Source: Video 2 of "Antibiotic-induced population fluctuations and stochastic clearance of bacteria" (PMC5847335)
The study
The authors place single Escherichia coli cells under different concentrations of bacteriostatic drugs (which suppress cell growth) or bactericidal drugs (which induce cell death), and use plate assays, single-cell time-lapse microscopy and a mathematical model to study how small populations change in size.

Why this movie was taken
It is the example for a bacteriostatic drug; companion movies show no drug and a bactericidal drug. Antibiotic-susceptible wild-type E. coli (strain NCM3722), grown in LB liquid without drug, were put as isolated cells under an LB agarose pad containing chloramphenicol at 0.7 × MIC (MIC: the lowest concentration giving no visible colonies on plates after 18 h). Single panel, phase contrast, 60× oil objective, 37 °C; no fluorescent marker. Frames are 19 min apart; filming began about 1–2 h after cells met the drug. The file repeats frames (about 23 distinct). No clock or scale bar is visible in the frames supplied.

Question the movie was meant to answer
How does the number of growing cells descended from each isolated cell change over time under this drug, and how do the different starting cells compare?

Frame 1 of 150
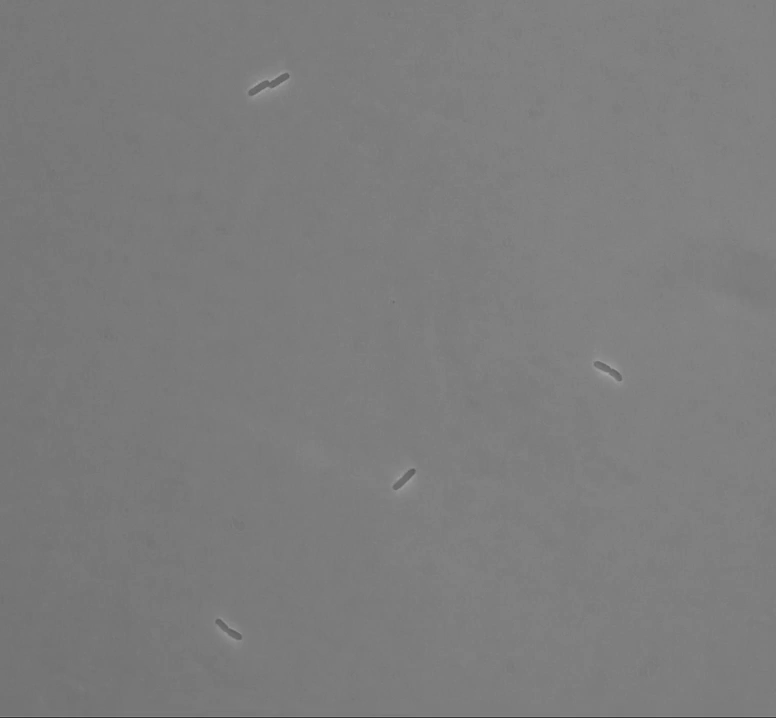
Four isolated E. coli founders, well separated under the agarose, are each about to start a lineage that can be counted on its own. An E. coli cell normally elongates as its ribosomes make new protein, then builds a septum at mid-cell and splits in two, roughly every 20 minutes in LB at 37 °C. Chloramphenicol binds the 50S ribosomal subunit and blocks peptide bond formation. It slows the synthesis of new cell mass without directly damaging the envelope. These cells carry no resistance, and at 0.7 × MIC the block should be partial, so the test is whether each founder keeps dividing, slows or stops, and whether the founders agree.

The cells have already met the drug for 1–2 h, long enough for several undrugged divisions, yet each site holds only one or two cell units, so growth has probably been strongly slowed already. The founders appear intact, being evenly phase-dark with no ghosts or bulges. They differ in cell-cycle stage: one has two daughters slipping past each other at their shared pole, two are pinched at mid-cell, and one is a straight rod without a clear constriction. A single frame cannot tell whether the pinched cells are still dividing or have stalled there.

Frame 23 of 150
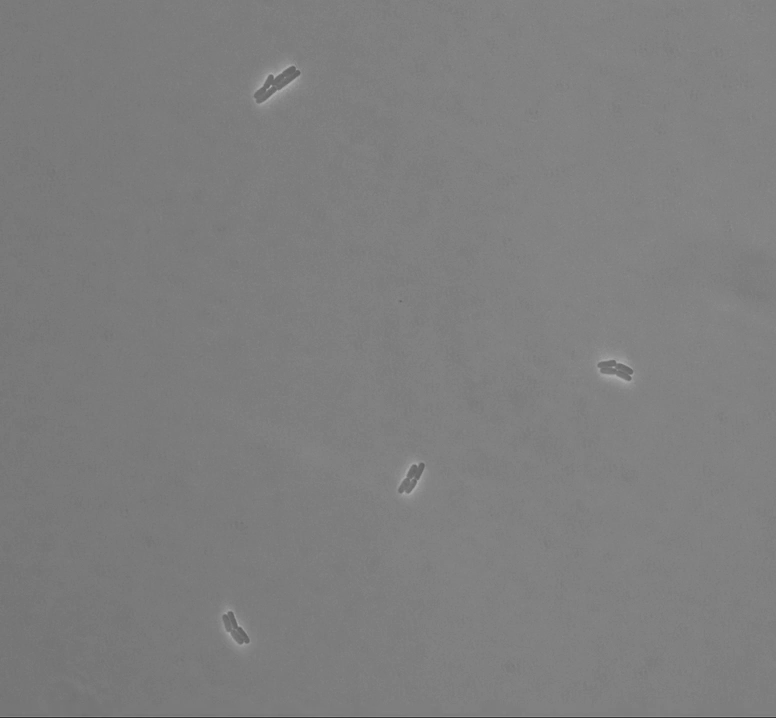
All four lineages are growing and dividing, so translation has been slowed but not stopped at 0.7 × MIC. Over about an hour, the straight rod divided into two within one 19-minute step, its daughters slid side by side, and both then divided to give four cells. The two pinched founders also separated and now form groups of four, so those constrictions were active septa rather than stalled ones. The starting pair has become at least four cells, with further constrictions making its count uncertain.

The rod's two divisions fall about 40 minutes apart, slower than the roughly 20 minutes usual for undrugged cells in LB. Total cell length seems only a little more than doubled, partly because the founders were already close to dividing. My earlier inference of strong slowing now looks too general: these cells may have lagged after meeting the drug and then resumed growth. Unblocked ribosomes probably still supply enough protein for elongation and septation. No lineage has arrested or lysed.

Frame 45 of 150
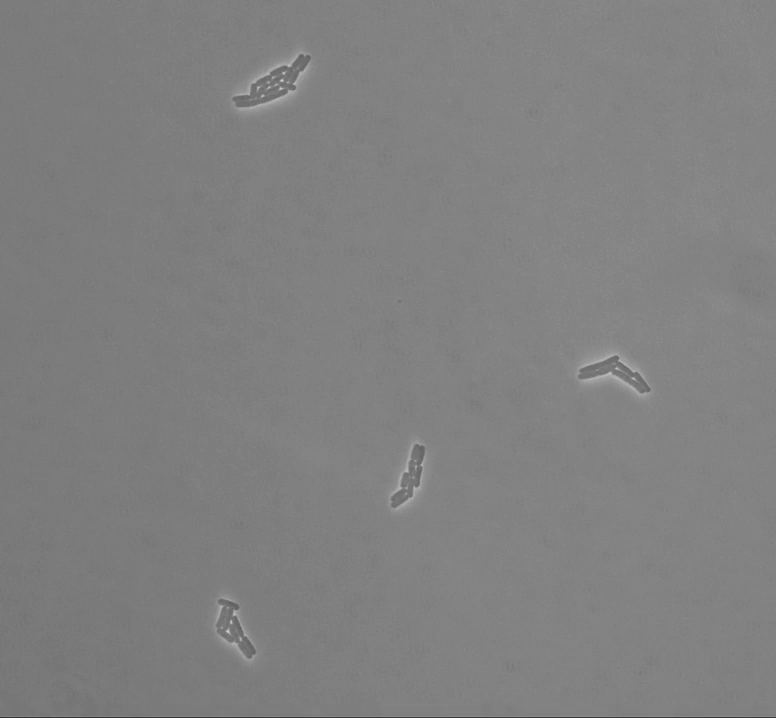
All four lineages complete roughly another generation in about 57 minutes, so growth continues under partial translation block, still slower than the roughly 20-minute doubling usual without drug. The former straight rod's lineage goes from four cells to eight of nearly their parents' size, so mass and number both about double. One sister pair divides about 19 minutes before the other, giving cycles of roughly 40–60 minutes within one lineage.

Elongation and septation are less well matched in the V-shaped lineage. One half has divided, while the other half's two cells have more than doubled in length and show only shallow constrictions. They make envelope and mass normally enough, so their division is probably delayed rather than blocked. Small differences in division proteins or ribosome content could cause this, but ordinary cell-cycle variation could too.

The founders differ mainly in head start: the initial pair's lineage now has about fifteen cells, the others roughly six to nine. No cell has visibly lysed.

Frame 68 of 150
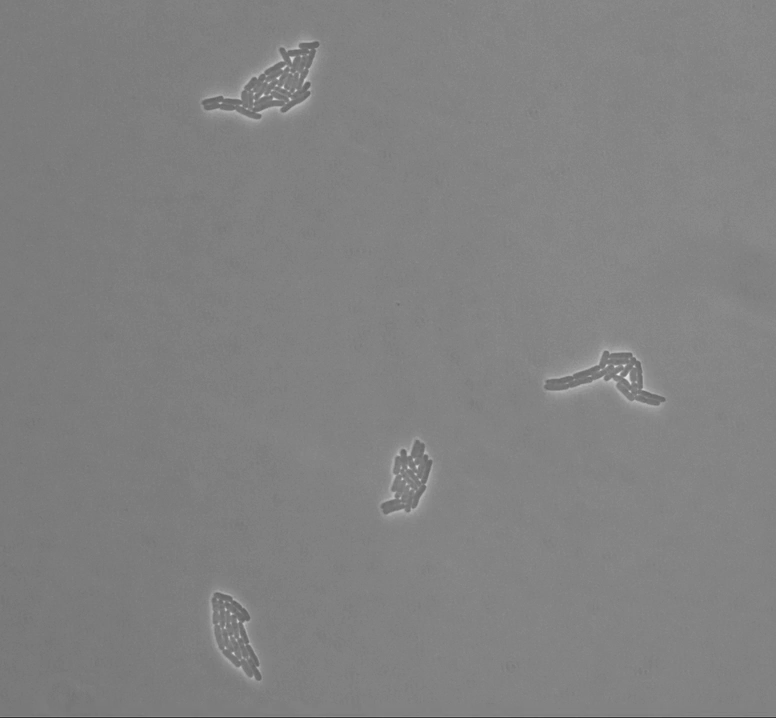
All four lineages slightly more than double in 57 minutes, so the partial translation block sets a slower pace without progressively shutting growth down. The former rod's lineage goes from eight cells to about twenty, and the initial pair's from about fifteen to roughly thirty-five. Their divisions are spread over successive 19-minute steps, so sisters are losing synchrony as small differences in cycle length add up. In other work, E. coli under sublethal chloramphenicol devotes more of its protein to ribosomes (PMC13622061), which could help sustain this rate, but phase contrast cannot show it.

In the V-shaped lineage, the long, shallowly constricted cells have now split into shorter units, supporting delayed rather than blocked division. One arm stays as paired files, while the other buckles into a cluster as elongating cells push against neighbours confined under the agarose. No founder's lineage has stopped growing, and no cell has visibly lysed, so the lineages still differ mainly in head start.

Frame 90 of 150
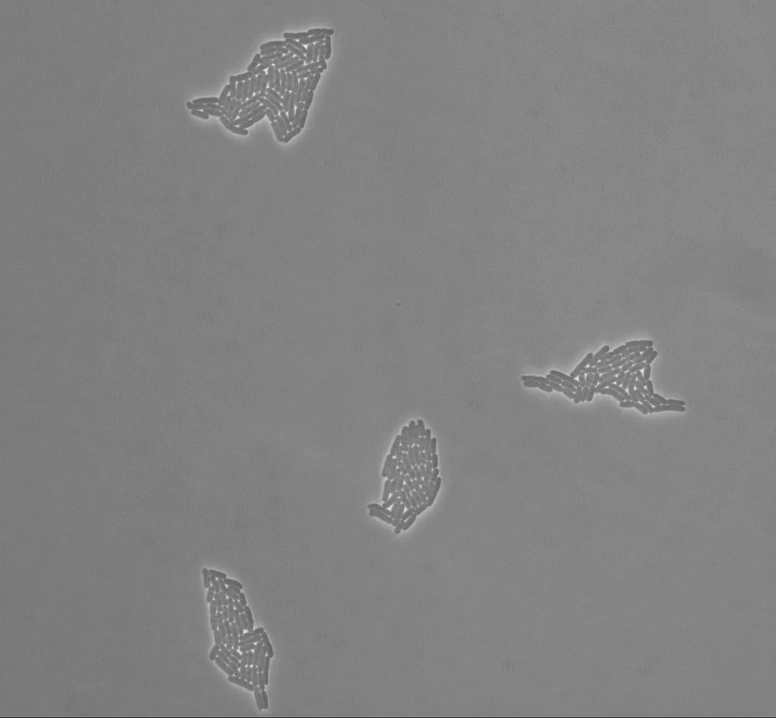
All four lineages slightly more than double again in about 57 minutes, so the partial translation block still sets a steady, slowed pace. The initial pair's lineage has grown to roughly eighty cells, and the other three now hold about 45–50 each. Dense packing makes these estimates. Daughters remain similar in length to their ancestors, with no filaments or visible lysis, so septation is keeping up with mass growth.

The V-shaped lineage's paired arm has now begun to buckle too, as its inner cells divide and swing sideways, while another lineage bulges near one end. This is probably growth pressure between confined cells rather than motility.

In other work, chloramphenicol-resistant E. coli can show growth-rate bistability, with growing and dormant cells side by side (PMC10953537), probably through feedback from their drug-inactivating enzyme. These susceptible cells lack that enzyme, which fits the absence of any stalled lineage, though four founders are a small sample.

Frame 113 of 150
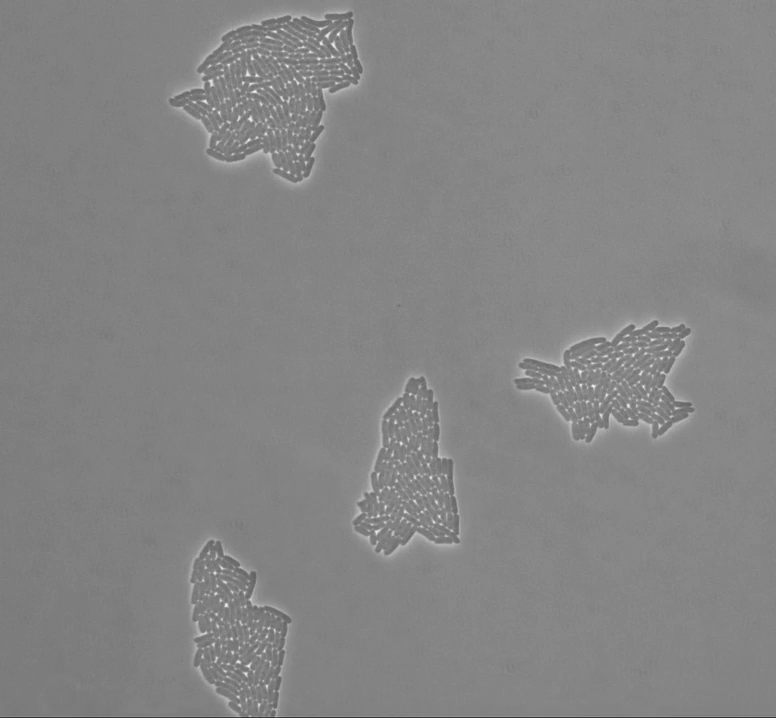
All four lineages have again slightly more than doubled in about 57 minutes, so the partial translation block still holds a steady doubling time of roughly 45–50 minutes. The initial pair's lineage now has very roughly 180 cells and the others about 100–120 each. Their ratio has hardly changed while the absolute gap has widened, as expected if all share one exponential rate and differ mainly in head start. The lowest lineage has grown past the field edge, so its count is now a minimum.

Each microcolony remains a single layer without visible lysis or filaments. With no evident deaths to offset divisions, chance has little opportunity to drive these lineages toward extinction. Files of aligned cells lengthen one colony while its base splays outward, and the V-shaped lineage's arm thickens as daughters slide alongside each other. Interior cells keep a similar size and packing, giving no sign that crowding limits growth yet; nutrients probably still diffuse to them through the agarose.

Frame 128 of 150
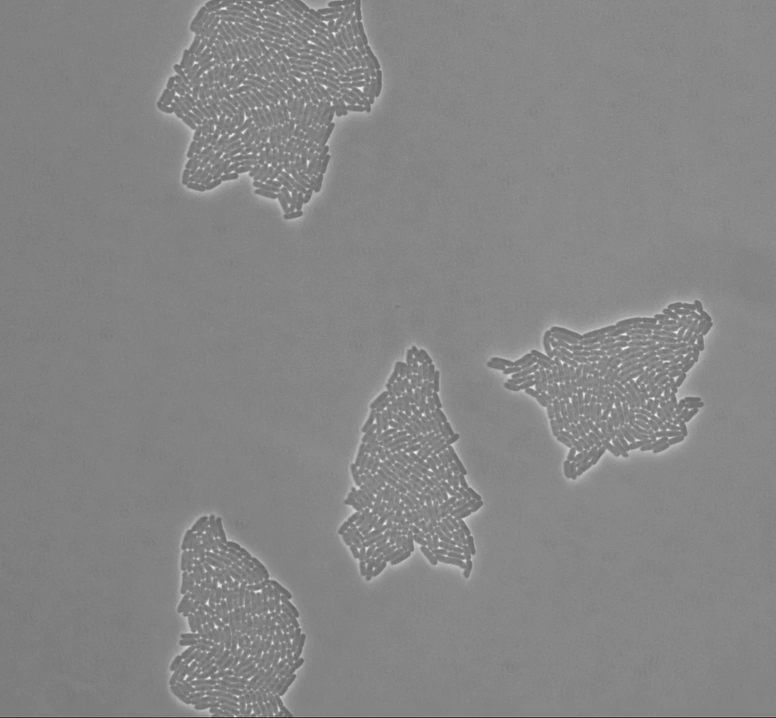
All four lineages keep growing at the same slowed pace. Over about 38 minutes each wholly visible colony's area grows by roughly 1.75-fold, as a 45–50 minute doubling predicts. The two lineages lying wholly in view probably hold about 190–205 cells each, while the initial pair's lineage now also crosses the field edge, so its count becomes a minimum too. The pace has neither faded nor sped up clearly over nearly five and a half hours. This suggests that the cells reached balanced growth under partial translation block, and that the growing population is not noticeably relieving the drug.

Growth pressure is reshaping the packing. Cells lined up along the former rod lineage's flank have kinked and now point outward, and the lowest lineage has filled its side notch, probably because cells elongating inside push neighbours into open space. Interior and edge cells remain similar in size, and I see no ghosts, filaments or second layer, so crowding still shows no clear cost.

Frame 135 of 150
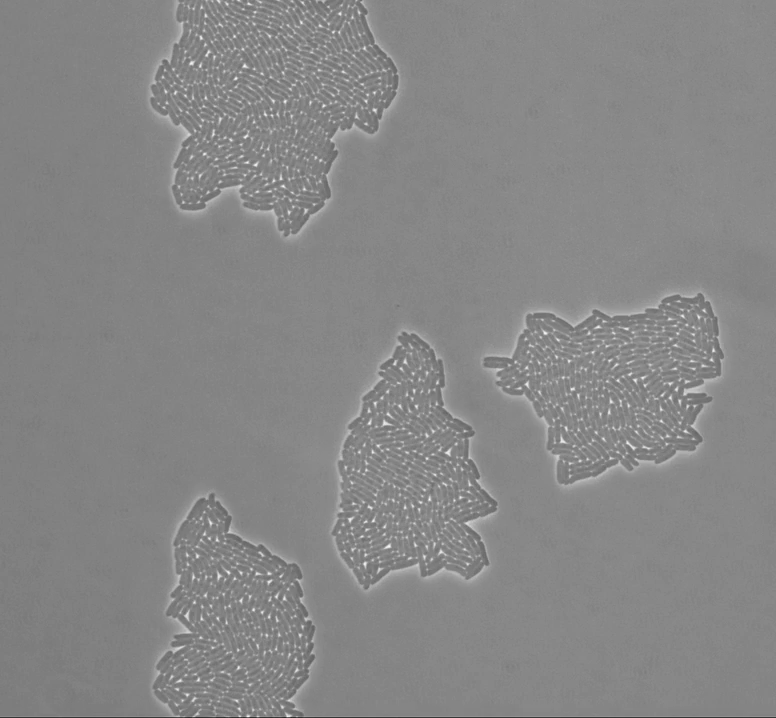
Both lineages lying wholly in view keep the same slowed exponential pace under partial translation block. Over about 19 minutes, one imaging step, each expands in area by roughly a third, as a 45–50 minute doubling predicts; undrugged cells doubling every 20 minutes would nearly double. Each probably now holds about 250–270 cells. The other two lineages also expand but cross the field edge, so their counts remain minimums.

Growth pressure still reorganizes the packing. In one colony, an outer file lying along the margin has bent into a new outward kink, probably because elongating cells were compressed end to end until the file buckled. In its neighbour, the notch at the base has shallowed while cells bulge from the flank. The gap between these two colonies has narrowed, but they have not touched, so each founder's descendants remain countable. I see no lysis, filaments or second layer, and no sign yet that they limit each other's nutrients.

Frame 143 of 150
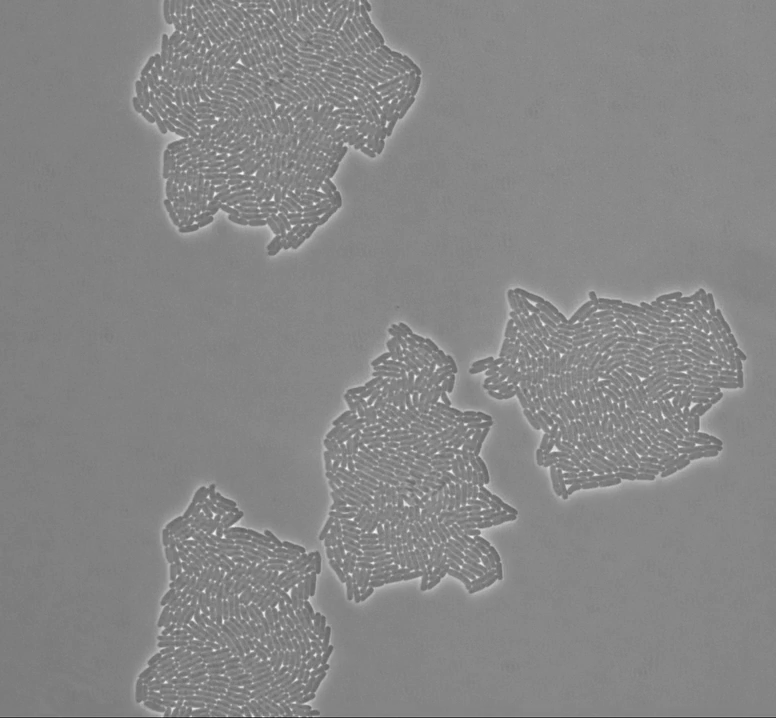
All four lineages keep growing at the slowed pace, but interior growth pressure may now be starting to lift cells out of the single layer. In one of the two colonies lying wholly in view, and in the initial pair's colony, small dark patches have appeared among interior cells where packing was more even 19 minutes ago. Overlapping cells would darken phase contrast this way, whereas lysed cells usually turn pale. In other work, E. coli under agarose begin a second layer near the colony centre, at about 250–500 cells depending on agarose stiffness, when compression and friction overcome the agarose pressing down (PMC4208374). If that is happening here, area and visible counts will soon understate growth.

The two wholly visible colonies expand by about a third, as expected, and probably hold roughly 340 cells each. The lowest lineage's shoulder has swung out to within about a cell width of its neighbour, so these families may soon be hard to count separately. I see no filaments, stalled lineage or clear slowing.

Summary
Chloramphenicol at 0.7 × MIC probably leaves enough 50S subunits unblocked for these susceptible E. coli to make protein, elongate and divide, but slowly. Four founders, two already pinched and one a just-divided pair, entered the movie intact. Within about 1 h all were dividing, and by about 2 h they had become roughly six to fifteen cells each. Lineages reached about 45–80 cells by nearly 4 h, and the two wholly visible colonies about 190–205 by 5.4 h and roughly 340 by 6 h. Colony area implies a doubling time of about 46–48 minutes across the movie. Undrugged cells in the companion movie double in about 20, so growth here is a little over twofold slower. Sisters lost synchrony, yet septation broadly kept pace with elongation, without the filaments and pale, lysed cells seen in the companion movie with a bactericidal drug. As cells grew against one another under agarose, aligned files buckled, flanks bulged and gaps filled, and dark interior patches near the end may be the first cells forced above the layer.

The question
The number of growing descendants rises nearly exponentially in every lineage, with no stalled or extinct family. Founders behave alike: the initial pair's lineage stays about 1.5–1.9 times larger, much as a head start predicts (frames 45, 90). Frames 1–143 show steady growth in the two wholly visible colonies. By frame 143, field edges hide two lineages' full counts and possible layering complicates the others. The movie answers clearly for these four founders, but only partly for the drug in general. It shows one concentration and four lineages, relies on a separate movie for undrugged growth, misses the first 1–2 h, and could miss rare non-growers. Absence of visible death suggests slower birth rather than chance loss, but does not prove it.

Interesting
Founders were only one or two cell units after 1–2 h in drug, then grew at nearly the full steady rate from the first imaging step. This could be a lag, already over, while cells rebalanced ribosome production, or cells may have settled onto the pad late. I am moderately unsure; filming from drug addition would test it. Ribosome content would be better followed by RNA-to-protein ratio, because fluorescent reporters can misreport it under chloramphenicol (PMC13622061).

In the V-shaped lineage, two cells more than doubled in length by frame 45, then split into ordinary-sized cells. Division timing seems to vary while later divisions restore size. The delay is fairly clear, its cause is not. Tracking FtsZ and added length per cycle, with and without drug, would separate drug effects from normal variation.

Dark patches appear inside two colonies by frame 143, but not obviously in the similarly sized V-shaped lineage. Early division geometry may set packing and where compression is relieved upward. I am unsure, because two patches are thin evidence. Confocal stacks of labelled cells on agarose of different stiffness would test it.

